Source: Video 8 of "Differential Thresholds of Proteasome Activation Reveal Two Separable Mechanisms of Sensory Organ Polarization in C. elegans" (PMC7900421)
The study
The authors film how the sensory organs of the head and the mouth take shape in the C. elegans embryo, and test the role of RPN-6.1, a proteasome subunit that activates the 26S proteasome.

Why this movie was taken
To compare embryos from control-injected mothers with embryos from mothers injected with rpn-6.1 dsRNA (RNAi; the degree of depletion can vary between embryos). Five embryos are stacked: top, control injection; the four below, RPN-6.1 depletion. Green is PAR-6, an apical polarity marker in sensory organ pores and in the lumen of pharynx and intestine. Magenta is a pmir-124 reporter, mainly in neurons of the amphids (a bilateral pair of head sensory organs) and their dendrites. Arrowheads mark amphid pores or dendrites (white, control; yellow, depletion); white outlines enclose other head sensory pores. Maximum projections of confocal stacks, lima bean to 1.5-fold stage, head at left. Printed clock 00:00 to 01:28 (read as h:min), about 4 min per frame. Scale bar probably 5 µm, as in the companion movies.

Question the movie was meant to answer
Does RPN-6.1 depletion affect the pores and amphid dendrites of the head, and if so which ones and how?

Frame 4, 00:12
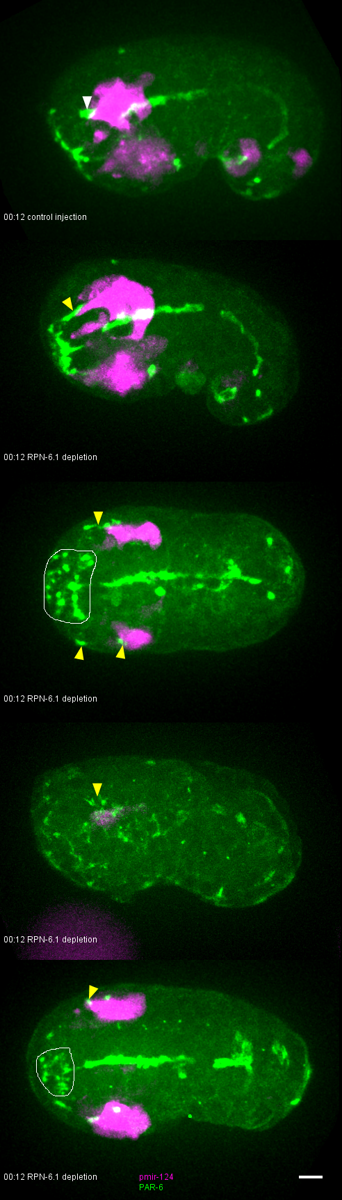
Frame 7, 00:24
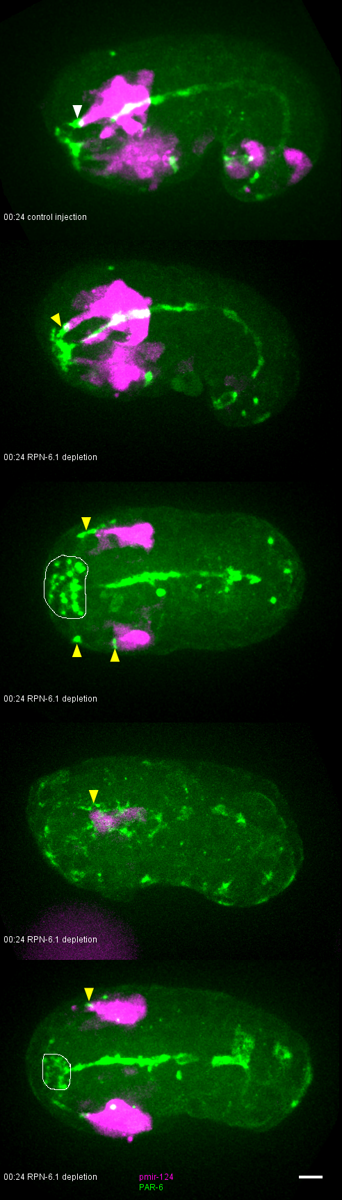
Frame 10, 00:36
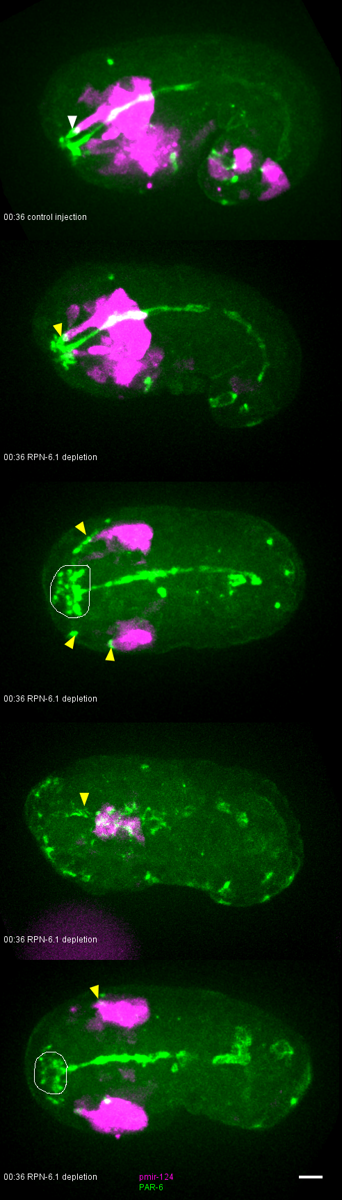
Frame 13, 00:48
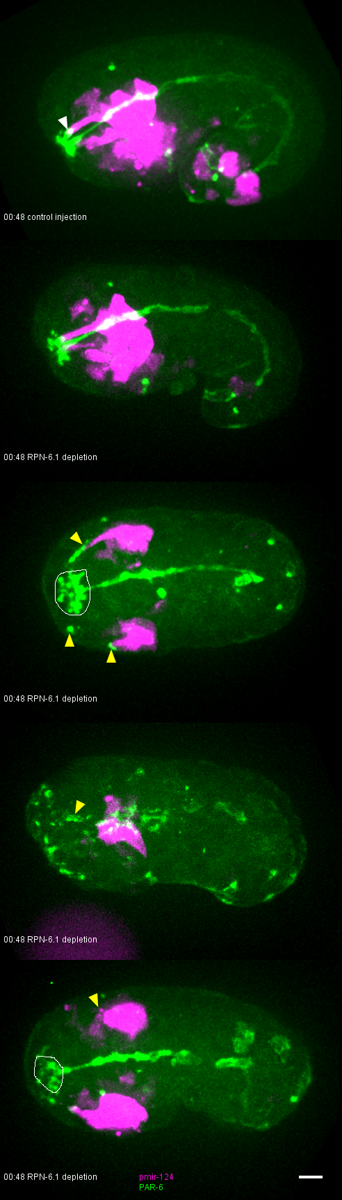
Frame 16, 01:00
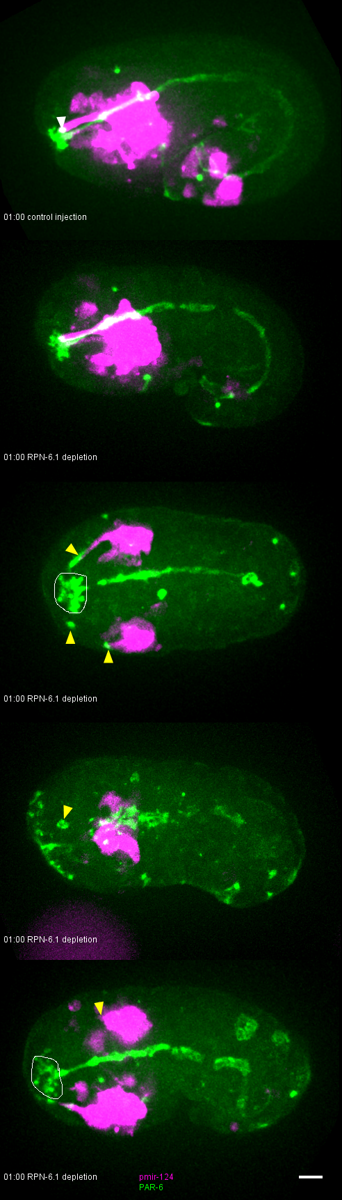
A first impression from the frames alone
Both sides start with two PAR-6 patches, then one side joins them and the other splits for good. Early on, two patches lie near the amphid on each side of this head. On one side they become a chain, then a streak with a late dendrite. On the other side the gap widens and then holds, with no dendrite between. Similar starting states with opposite outcomes would fit a bistable coupling step: patches bridged before the tissue moves stay together, and unbridged ones are pulled apart. The two patches could also be two different structures, such as glia and neurons, that are normally joined. Notes describe the split, but not that both sides may begin divided.

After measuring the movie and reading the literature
One worm nose organ rejoins, its partner splits
In one proteasome-depleted worm embryo both nose sense organs begin with a broken opening, and the side whose pieces lie closer together rejoins while the other stays broken; the authors already tabulated this kind of left-right difference.

What cannot be tested comes first: there are no separate markers for glia, dendrite tips or junctions, nothing before frame 1, and too few embryos to ask whether the first gap predicts the outcome.

Each amphid normally has one pore, a patch of apical PAR-6, which moves to the nose with the dendrites behind it. In wild type I found one pore object on 5 of 5 sides in 3 embryos, with a separate, probably deirid, spot further back in S5.

In the third panel, an embryo the authors class as moderately depleted, both sides begin with two patches, as the first reader said. On the top side they are 22 px (5 µm) apart. Signal in the gap is at background in frames 1-2 and clearly above it by frame 4 (158 against 92±6). They become a chain and a streak with a dendrite, although the exact frame of joining depends on threshold. On the bottom side they begin 33 px (7.5 µm) apart, reach 41 px, then vary between 37 and 45 px. That gap never exceeds background in 21 tracked frames, and only a short process ends at the rear patch.

The inference is weaker. The starting states are not alike, and the side that rejoined was also unbridged at first, so early bridging does not explain it. Unequal starts need no bistable switch.

A second depleted embryo, in S9, limits the claim further. Pieces 3.3 µm apart joined; on the other side patches 6.2 µm apart stayed separate through eight frames. Over both embryos, 2 of 2 close sides joined and 2 of 2 distant sides did not, a post hoc count. Yet the unjoined S9 side still grew a dendrite, its rear patch moving forward at the tip. A visible PAR-6 gap therefore does not prevent extension, and I withdraw my earlier statement that it does. This embryo also shows a third, static dot beside the amphid, which supports reading the trailing bead in our embryo as deirid.

The alternative, that front and rear patches are different parts of the organ, remains open: the rear patch caps the dendrite and the front one does not. Cause and mechanism are untested.

The source paper reports the essentials. Its text describes one-sided failures and split pores, Figure 5B shows this embryo, and Supplementary Figure S2 scores an embryo split and arrested on the left, and partly split then coming together on the right. The nearest other study opened shows one amphid failing while its partner is towed normally. Only the gap measurements are added.

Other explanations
1) Bistable coupling from equal starts: about 7%. For: opposite endpoints in 1 embryo. Against: starts are unequal; the rejoining side was itself unbridged in frames 1-2, contrary to 'unbridged ones are pulled apart'; one unbridged side in S9 has a third outcome; the table contains many intermediates. 2) A patch is another organ: about 15% for a main patch. The top side's trailing bead is probably the deirid (about 75%): S9 row 2 shows an equivalent static dot separate from both amphid patches, x=166 to 155 over 12 frames, and wild-type S5 has one on both sides. Against for the bottom rear patch: it sits at the magenta front and ends on a process. The front patch has no independent identity marker and could be a neighbouring sensillum. 3) Front is socket/epidermal and rear is dendrite tips, normally joined: about 45%, compatible with the best reading. For: in S9 the rear patch caps the growing dendrite while the front patch has none; after wild-type pore ablation a small spot is seen on the dendrite tip. Against: no cell markers. 4) Projection or saturation artefact: under 5% for the bottom split; the top frame-4-to-8 bridging is threshold-sensitive.

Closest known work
PMC7900421 (opened, source): same phenotype, same embryo, split and rejoining outcomes tabulated by side; no gap measurement. PMC6400498 (opened, passages): PAR-6-positive rosette vertex becomes dendrite tips attached to migrating epidermis; 4 of 88 dyf-7 and 16 dyf-7;sax-7;hmr-1(RNAi) embryos have one amphid failing while the other reaches the nose. Same: one-sided failure of towing. Differs: dendrite-tip detachment, with no split pore or rejoining in the passages read. PMC8544517 (not opened, abstract only): dig-1 glial fragmentation, larval/adult. Left as new: only the starting-gap measurement.

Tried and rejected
Equal starting states. My first claim that dendrites follow only a physically connected rear patch: contradicted by S9 row 2 and withdrawn. My first statement that S9 holds 3 other depleted embryos: wrong, row 3 re-shows an S8 embryo. Fixed 41 px plateau: actually 37-45 px. Clean single-frame joining: threshold-dependent. Wild-type paired pore patches: not found on 5 of 5 sides apart from the deirid-like spot and small specks. Panel 5 top: front spot 50 px ahead of the rear patch, moving to the mouth; identity unclear, rear signal falls below cut after frame 10, so not counted. Magenta-front position not used for dendrite length (fixed cut). Frame repeats: none.

